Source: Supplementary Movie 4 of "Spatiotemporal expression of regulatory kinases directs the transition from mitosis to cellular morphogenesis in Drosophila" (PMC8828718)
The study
Nascent myotubes are immature, post-mitotic muscle precursors that elongate and attach to tendon cells. The authors study Back seat driver (Bsd), a serine/threonine kinase, using a nonsense allele, bsd¹, recovered in a genetic screen for myotube guidance, and ask what it does in these cells.

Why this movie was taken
To follow the cytoskeleton in living embryos from Stage 12 on. Left panel, wild type (wt); right panel, bsd¹ mutant. slou.Gal4 drives both markers: Nod.GFP (green), which localizes to microtubule minus ends, and LifeAct.RFP (violet), which labels F-actin. The myotubes of interest are longitudinal oblique 1 (LO1); slou.Gal4 is also active in several other muscles (DT1, VA1, VA3, VT1). Confocal time-lapse; imaging began when Nod.GFP became detectable. The printed clock runs from 00:00 to 04:25, read as hours:minutes (units not printed), about 5 min per distinct frame; the methods state 6 min. The scale bar length is not given.

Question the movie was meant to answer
How are microtubule minus ends and F-actin arranged in myotubes over time, and is this the same or different in wild-type and bsd¹ embryos?

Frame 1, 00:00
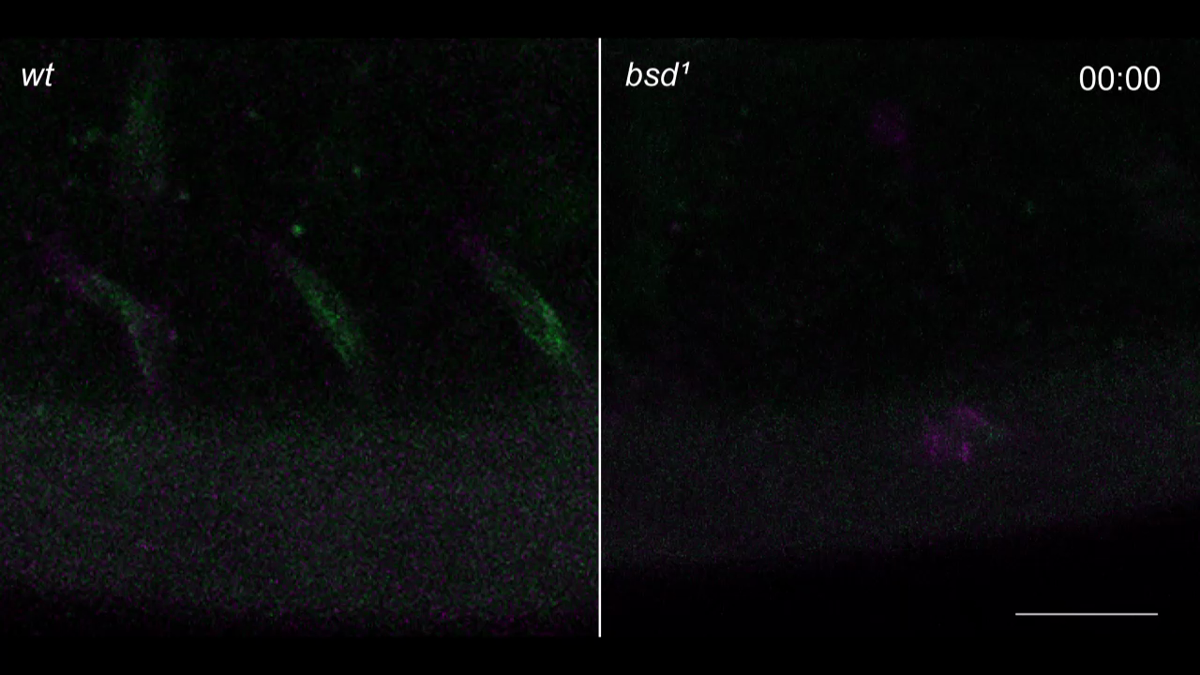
Each LO1 myotube grows from a single founder cell that elongates and sends its leading ends toward tendon cells in the epidermis; in other live imaging LO1 reaches its attachment sites while still mononucleate, and fusion with neighbouring myoblasts follows (PMC11417883). In migrating myotubes generally, F-actin drives protrusion at the leading ends, while microtubules give the long axis stability and a track for transport. Here Nod.GFP reports where microtubule minus ends lie and LifeAct.RFP reports F-actin, so the movie tests whether losing the kinase Bsd disturbs either arrangement as the cells choose a direction and lengthen.

The wild-type myotubes are already polarized: three segmentally repeated cells, probably LO1, are slender and oblique. Nod.GFP fills their central shafts in a grainy pattern, suggesting minus ends lie mainly in the cell body, while LifeAct is enriched at the end farther from the embryo margin, probably a leading edge. One bent cell also has F-actin toward its other end. A fourth elongated cell beyond them is probably another slou-expressing muscle.

The bsd¹ embryo shows no comparable elongated cells, only a compact, irregular LifeAct-rich cell or cluster near the margin and a fainter rounded one deeper in, with hardly any Nod.GFP. Their identity is uncertain, and weak reporter expression, a younger stage or a different focal plane could explain this as well as a Bsd defect.

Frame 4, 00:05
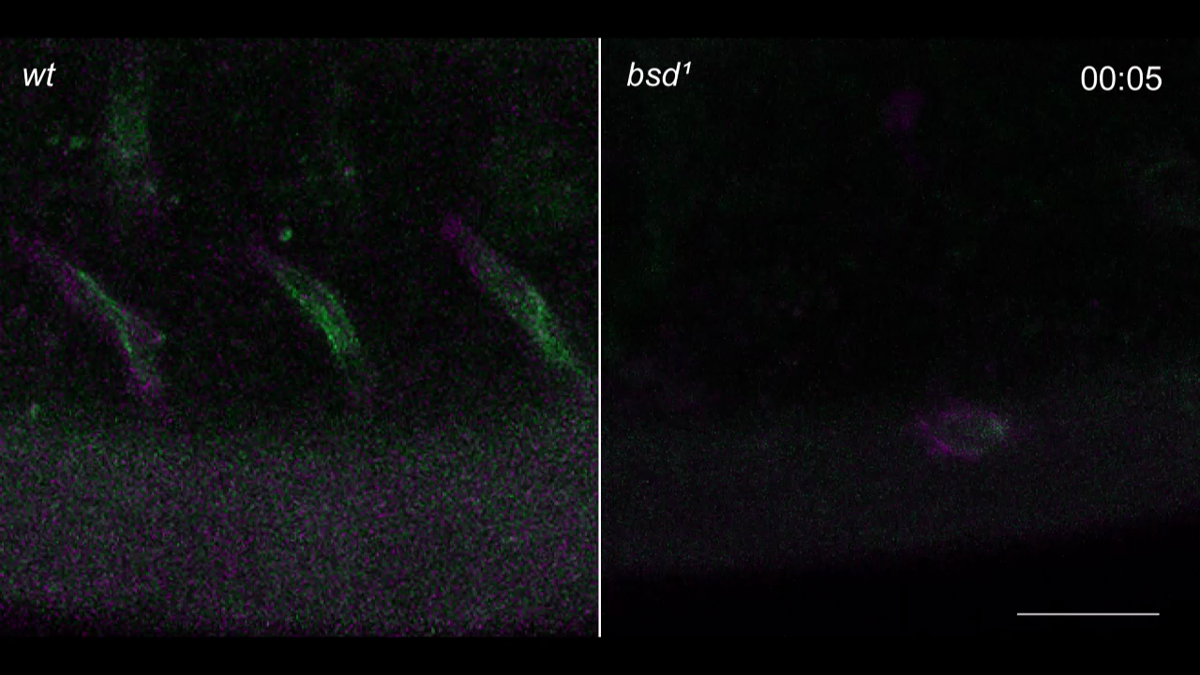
The wild-type myotubes keep their polarity while their shape is still being remodelled. The bent cell has straightened, and its Nod.GFP now forms a more continuous streak along the shaft, as if its microtubules were aligning with the long axis. LifeAct marks both of its ends and outlines a small side protrusion at the former bend, so actin is probably still probing more than one direction. Its neighbours keep Nod.GFP in the shaft, strongest toward the margin in one, with LifeAct at the far tip. Slight drift of the embryo makes any lengthening hard to judge over five minutes.

In bsd¹, the irregular patch now looks more like a single spindle-shaped cell, with LifeAct around its rim and faint Nod.GFP inside, mostly toward one end. Cortical F-actin without a clear leading end would fit a cell that has not begun directed growth, but a focus change could also produce this outline. The deeper cell is unchanged.

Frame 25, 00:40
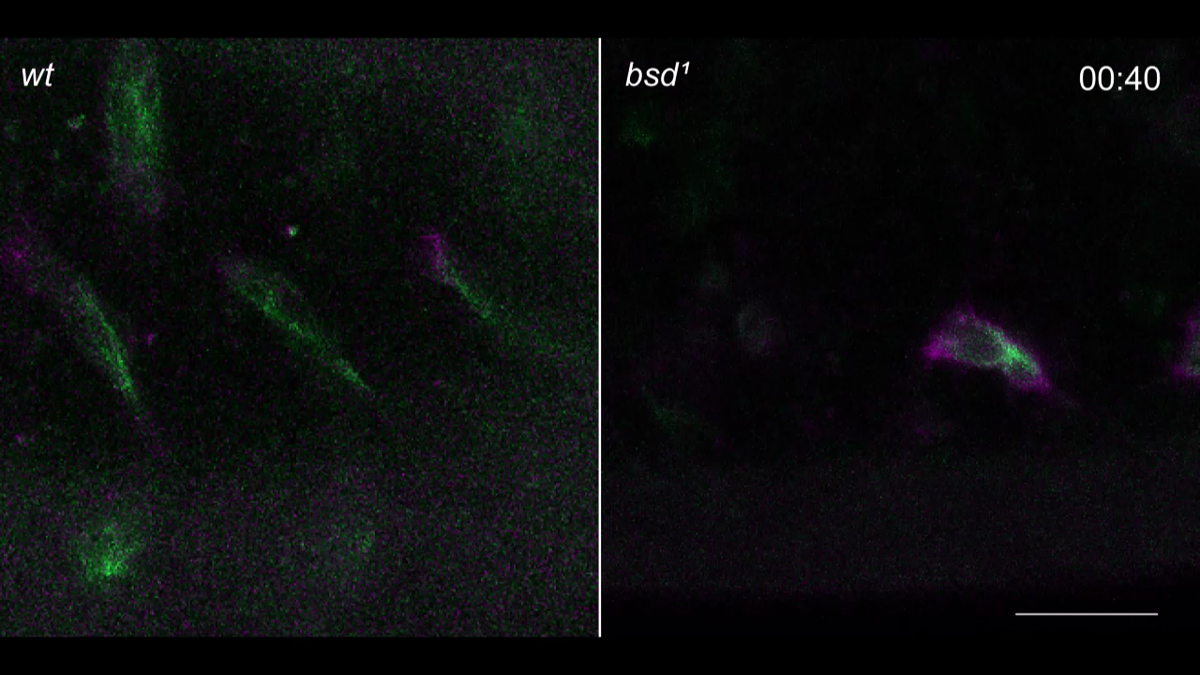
The wild-type myotubes are settling onto a single long axis. The formerly bent cell has lost its broad side protrusion, leaving only a small LifeAct spot beside it, and it and its neighbour now taper toward the embryo margin. Nod.GFP still runs along the shafts, while LifeAct is clearest at the far tips, so the separation of minus ends from leading actin is holding. The third cell's margin-side end fades into haze, so its apparent shortening is probably a focus effect. A Nod.GFP patch nearer the margin is probably another slou muscle.

The bsd¹ cell can still change shape: it goes from oval to pointed, then blunt, and by 00:40 is bent and longer. LifeAct marks both ends, with several projections at the broad one. Nod.GFP has brightened and is densest beside a dark oval, probably the nucleus, toward the narrow end. This cell was therefore partly just early in reporter expression. It has also shifted away from the margin, though embryo rotation may contribute. A second LifeAct-rich cell is entering view.

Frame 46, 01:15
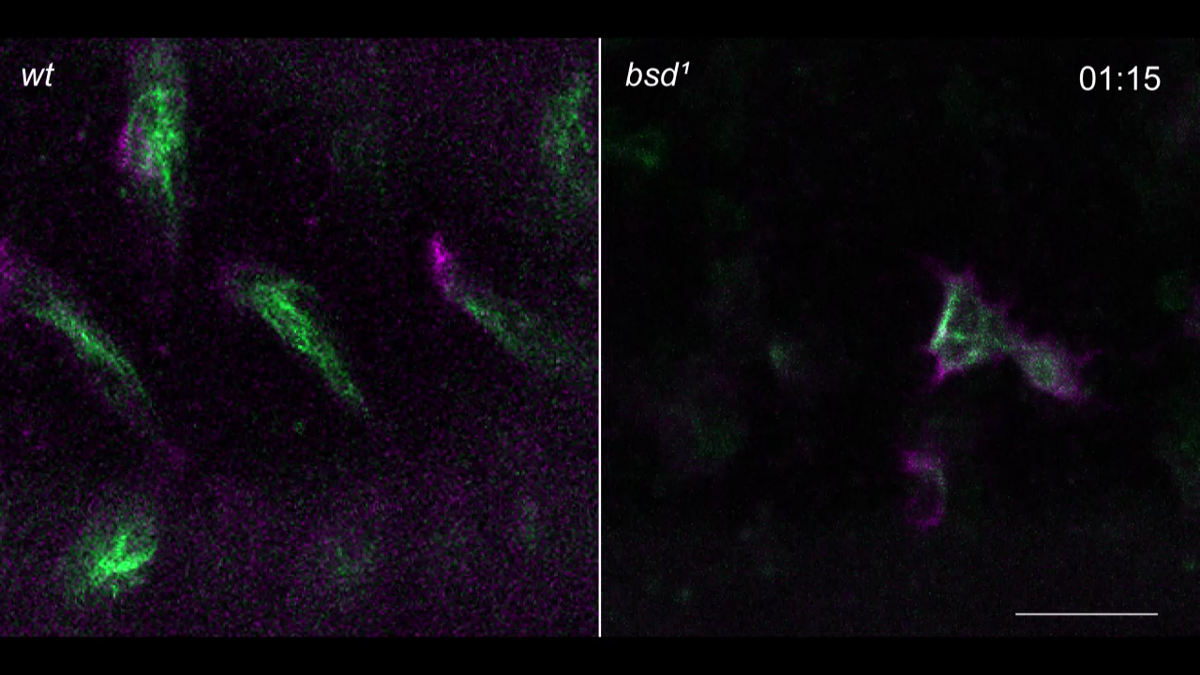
The wild-type myotubes keep one polarized axis while they lengthen and their microtubule arrays become more ordered; the middle cell is now about a quarter longer than at 00:05. Nod.GFP now resolves into lengthwise strands in the shafts, clearest in the middle cell after 01:00, probably through bundling plus reporter build-up, although shifting image gain adds to the brightening. LifeAct stays at the far tips, strongest in the third cell, whose margin-side half has reappeared, supporting a focus effect earlier. The first cell also has a faint LifeAct patch beyond its margin-side Nod.GFP, so it probably has two leading ends with minus ends between them.

The bsd¹ cell does something different: it draws out into two lobes joined by a narrow waist, both bearing short LifeAct spikes in several directions. Actin protrusion is therefore active but not focused on one axis. Nod.GFP, densest near the narrow end at 00:40, now forms a bright line along the broad lobe's outer edge, suggesting misplaced minus ends. Two adjoining cells remain possible. Another LifeAct-rich cell appears nearer the margin, while the one seen entering at 00:40 has left view.

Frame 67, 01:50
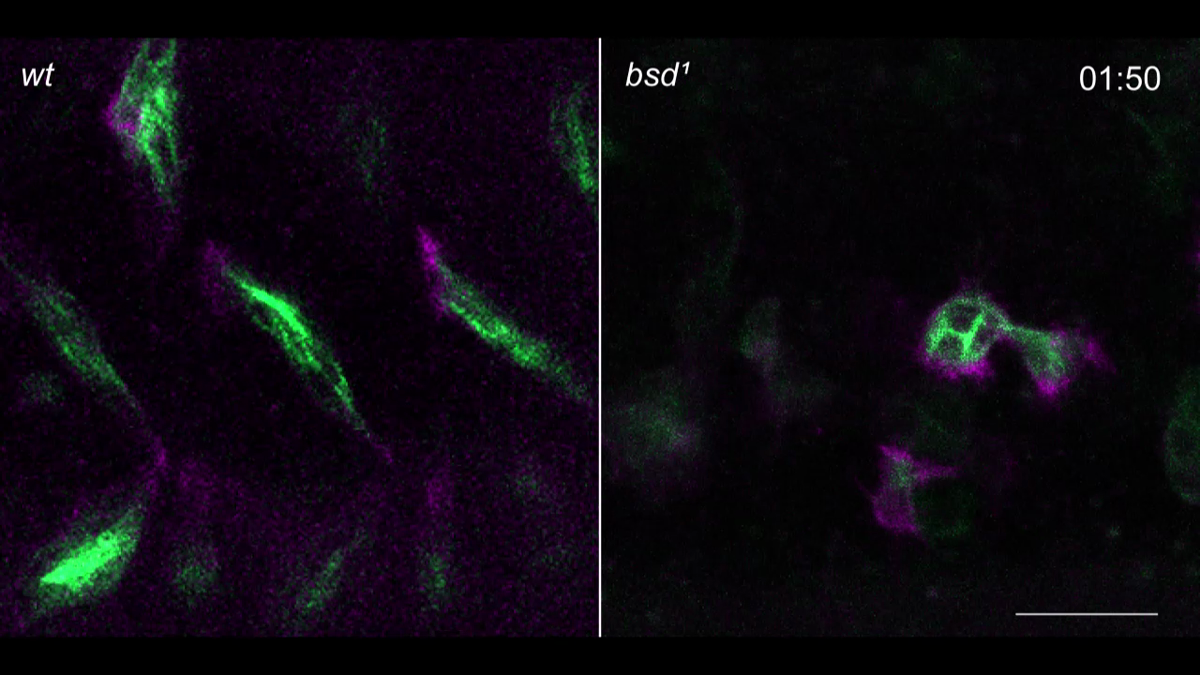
The wild-type LO1 myotubes now appear to extend actin-rich tips at both ends, with microtubule minus ends gathered between them. The middle cell, about 40% longer than at 00:05, gains a faint margin-side LifeAct tip from about 01:30, beyond its Nod.GFP, which condenses into thick lengthwise bundles, brightest toward the far end. The first cell narrows toward its LifeAct patch, while the muscle nearer the margin changes from a rounded patch into a tapered spindle pointing at the same spot. They may be converging on a shared tendon site, though no tendon marker confirms this.

The bsd¹ cell remodels without comparable lengthening: its broad lobe rounds up and its waist thins, while LifeAct spikes persist at the other lobe. Nod.GFP now forms bars around two or three dark ovals, probably nuclei, with none of the shared direction of the wild-type bundles. The earlier "outer edge" line may therefore have been perinuclear. Several nuclei would imply fusion, perhaps between founder myotubes, which is known to occur without Bsd (PMC11417883); borders between clustered cells remain possible. The cell nearer the margin becomes multi-pointed, again without a dominant leading end.

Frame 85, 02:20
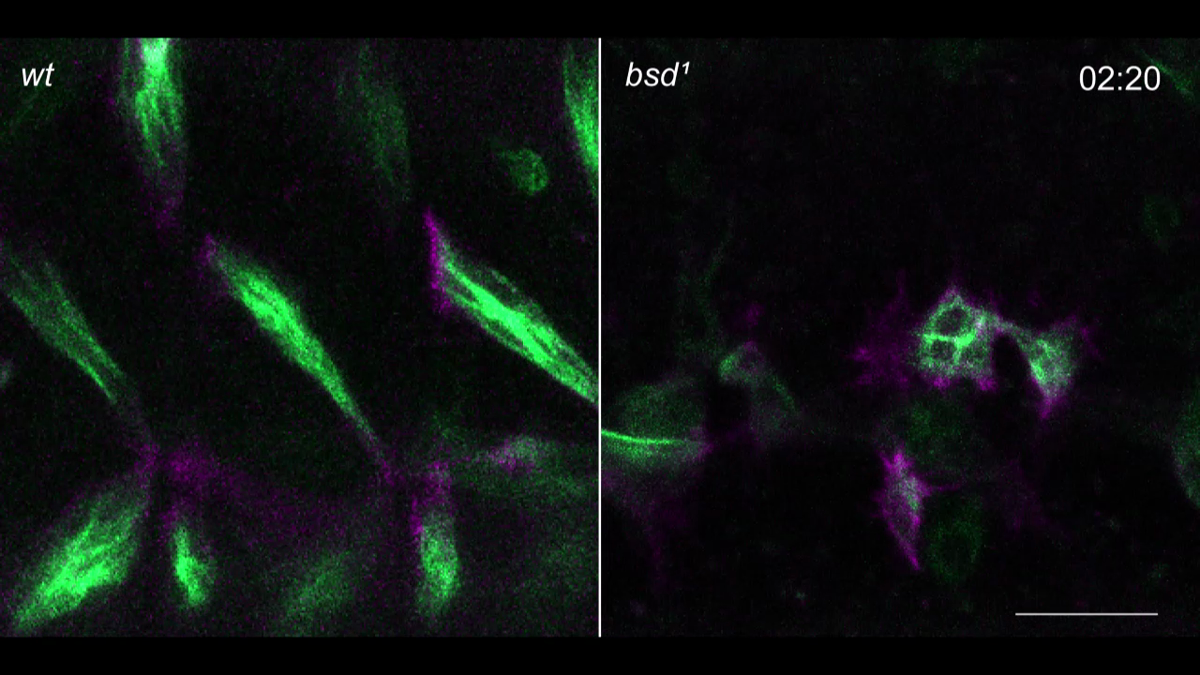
The wild-type LO1 myotubes seem to be shifting from elongation to consolidating their ends. The middle cell's margin-side tip barely advances, staying beside a shorter muscle whose own LifeAct-rich end points toward it. The first cell meets neighbouring muscles in the same way, and this segmental repeat strengthens the idea of shared tendon sites. The third cell's far LifeAct tip broadens along its end, perhaps spreading on its target. Nod.GFP resolves into several parallel strands as the shafts thicken, possibly through myoblast fusion, though focus contributes.

The bsd¹ cell stays protrusive without lengthening: LifeAct spikes fan out from both lobes, most on the broad lobe's outer side by 02:20. Nod.GFP rings the dark ovals, supporting perinuclear minus ends, and around 02:05–02:10 it runs through the waist, favouring one connected cell. The defect is not uniform, however: the cell nearer the margin narrows into a spindle, and another at the field edge condenses Nod.GFP into one straight line, so some mutant cells, perhaps other muscles, can form linear arrays.

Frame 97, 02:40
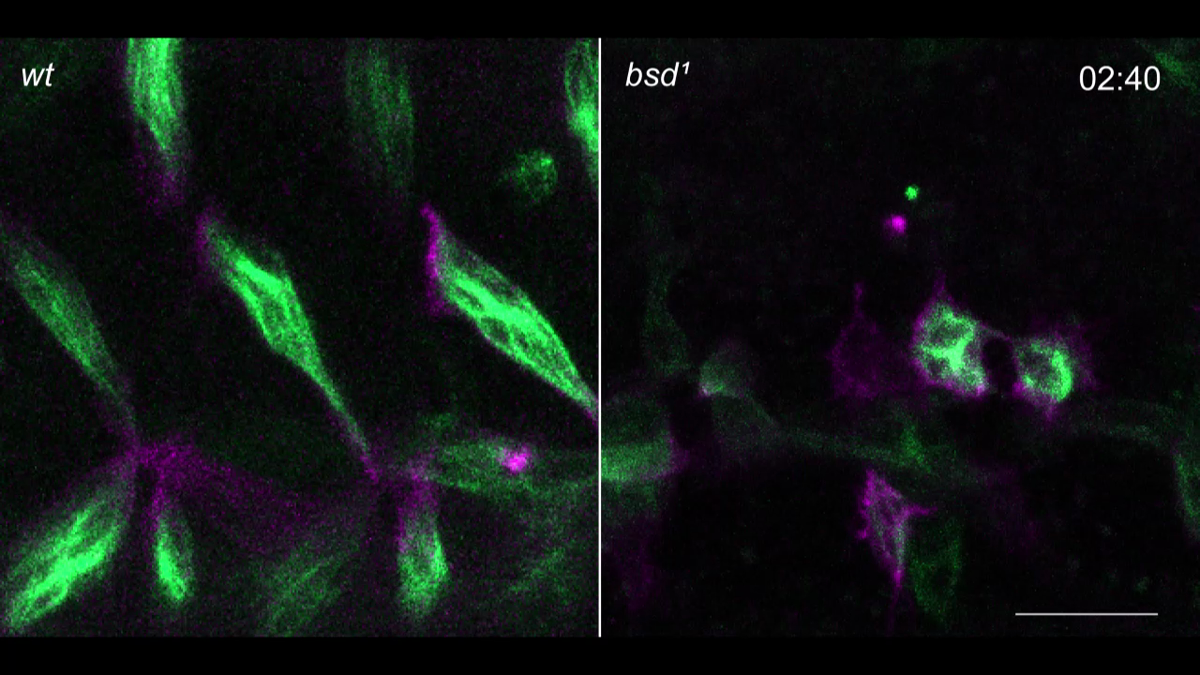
The wild-type myotubes hold their ends in place while their shafts reorganize around what are probably nuclei. The middle cell swells midway and keeps a slender neck toward the margin. Its Nod.GFP bundles part around dark ovals, most clearly from 02:35, and similar ovals lie between strands in the third cell. Several nuclei enclosed by lengthwise arrays would fit a fused, growing myotube, though focus may help reveal them. LifeAct remains at the tips and muscle junctions, consistent with ends consolidating rather than advancing.

In bsd¹, the two lobes grow more compact, and by 02:40 only a thin LifeAct-marked strand visibly links them. Nod.GFP curves around the dark ovals in both, with no shared long axis, so one stretched cell or two touching cells both remain possible. The outer LifeAct fan I assigned to the broad lobe now looks like a separate, spiky cell almost without Nod.GFP. The straight Nod.GFP line at the field edge splits and blurs, so that linear array either loosened or left focus.

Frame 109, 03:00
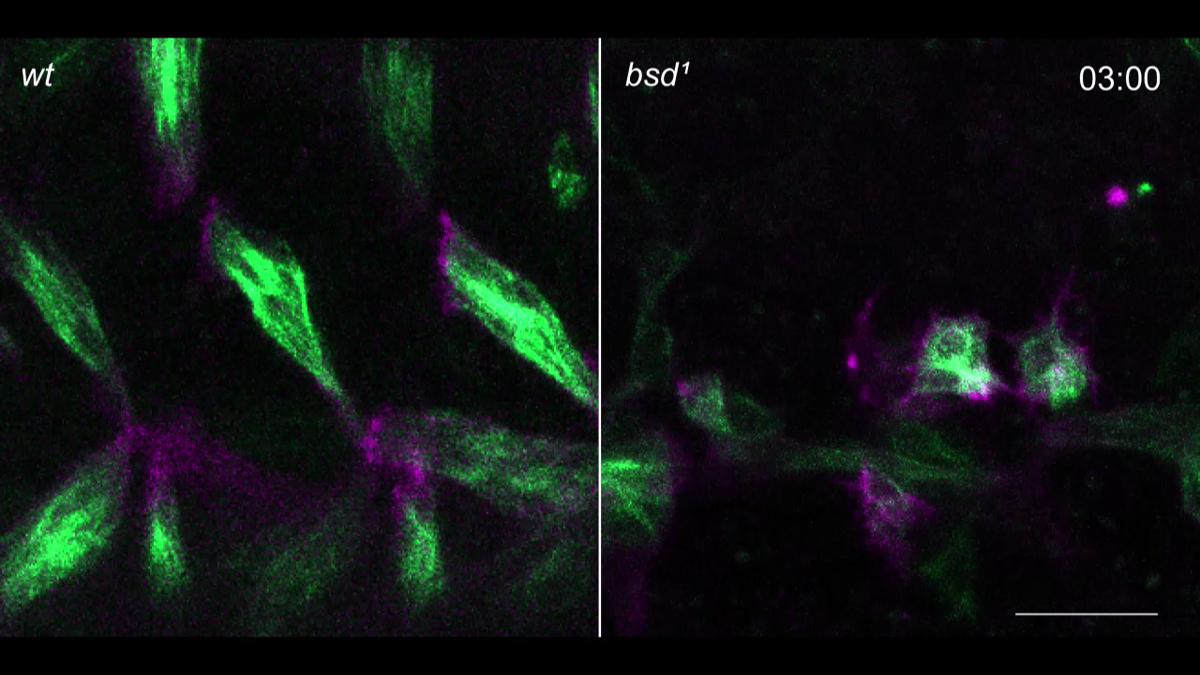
The wild-type myotubes keep their ends anchored while the bulk of the cell thickens, as expected if elongation is over and contacts are maturing. The middle cell keeps its narrow margin-side neck, but its far half broadens and Nod.GFP gathers into strands along its edges by 02:55, perhaps displaced by nuclei. The third cell's LifeAct hook settles into a flatter cap across its far tip, fitting a spread contact more than a searching protrusion. At the middle cell's junction, LifeAct intensifies from 02:45 as a broader neighbouring muscle comes into view, an abrupt change that is partly focus.

The bsd¹ lobes stay rounded, and their connecting strand is hard to see by 03:00. Nod.GFP loses its bright crescent in one and rings an oval in the other, overlapping LifeAct at one edge, so minus ends and actin remain poorly separated. One lobe sends out a longer LifeAct process after 02:50, while the body stays put. The cell nearer the margin becomes blunter, so its earlier spindle shape did not persist.

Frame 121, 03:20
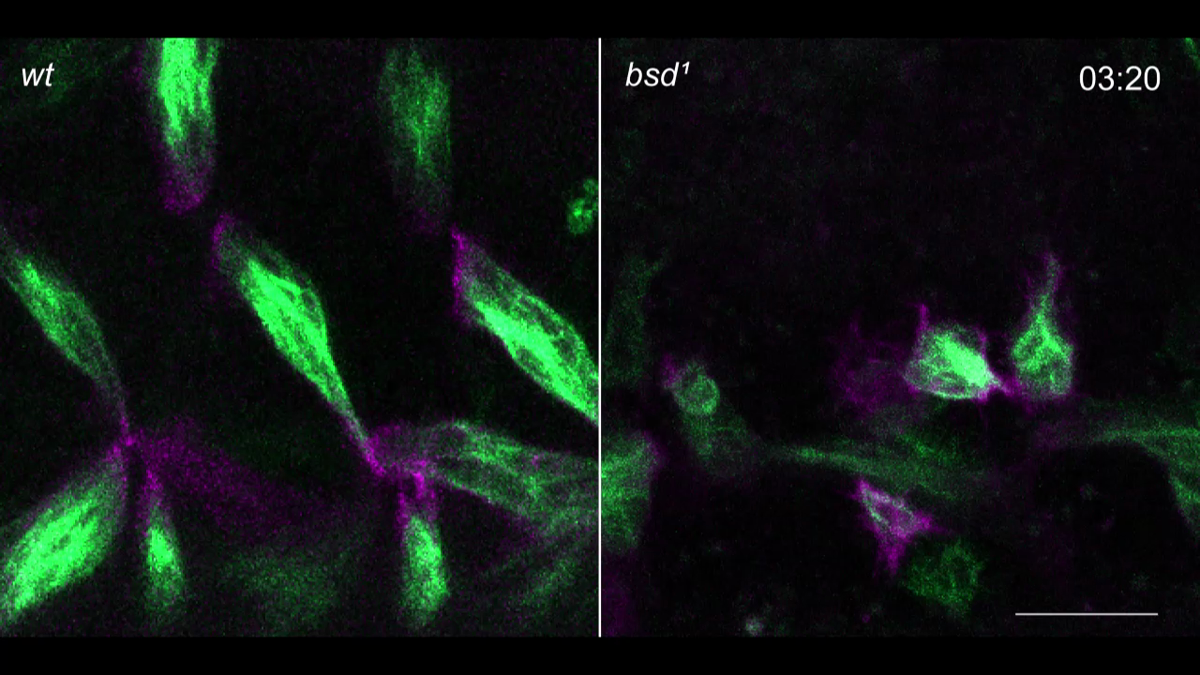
The wild-type myotubes keep both ends fixed while their microtubule arrays extend closer to the contacts. In the middle cell, Nod.GFP now runs down the narrow neck almost to the junction, where LifeAct sharpens into a compact border with its neighbours. Minus ends may be filling the neck as the attachment matures, though better focus could contribute. At the far ends, LifeAct caps still lie beyond the densest Nod.GFP, so polarity persists without advance.

In bsd¹, the lobe with the long process changes from round to teardrop-shaped. Its Nod.GFP forms an open ring by 03:10, probably around a nucleus, then reaches into the base of the process by 03:20, with LifeAct beyond it. This mutant cell can therefore align the two markers locally, although its body hardly lengthens. The other lobe stays compact, but its Nod.GFP begins to leave the ring pattern, massing into a broad band that points at its LifeAct-rich corner facing its partner. This is the first hint of a shared direction in its array, long after the wild-type strands formed. A long, faint neighbour with lengthwise Nod.GFP, probably another muscle, again shows that the defect is not uniform.

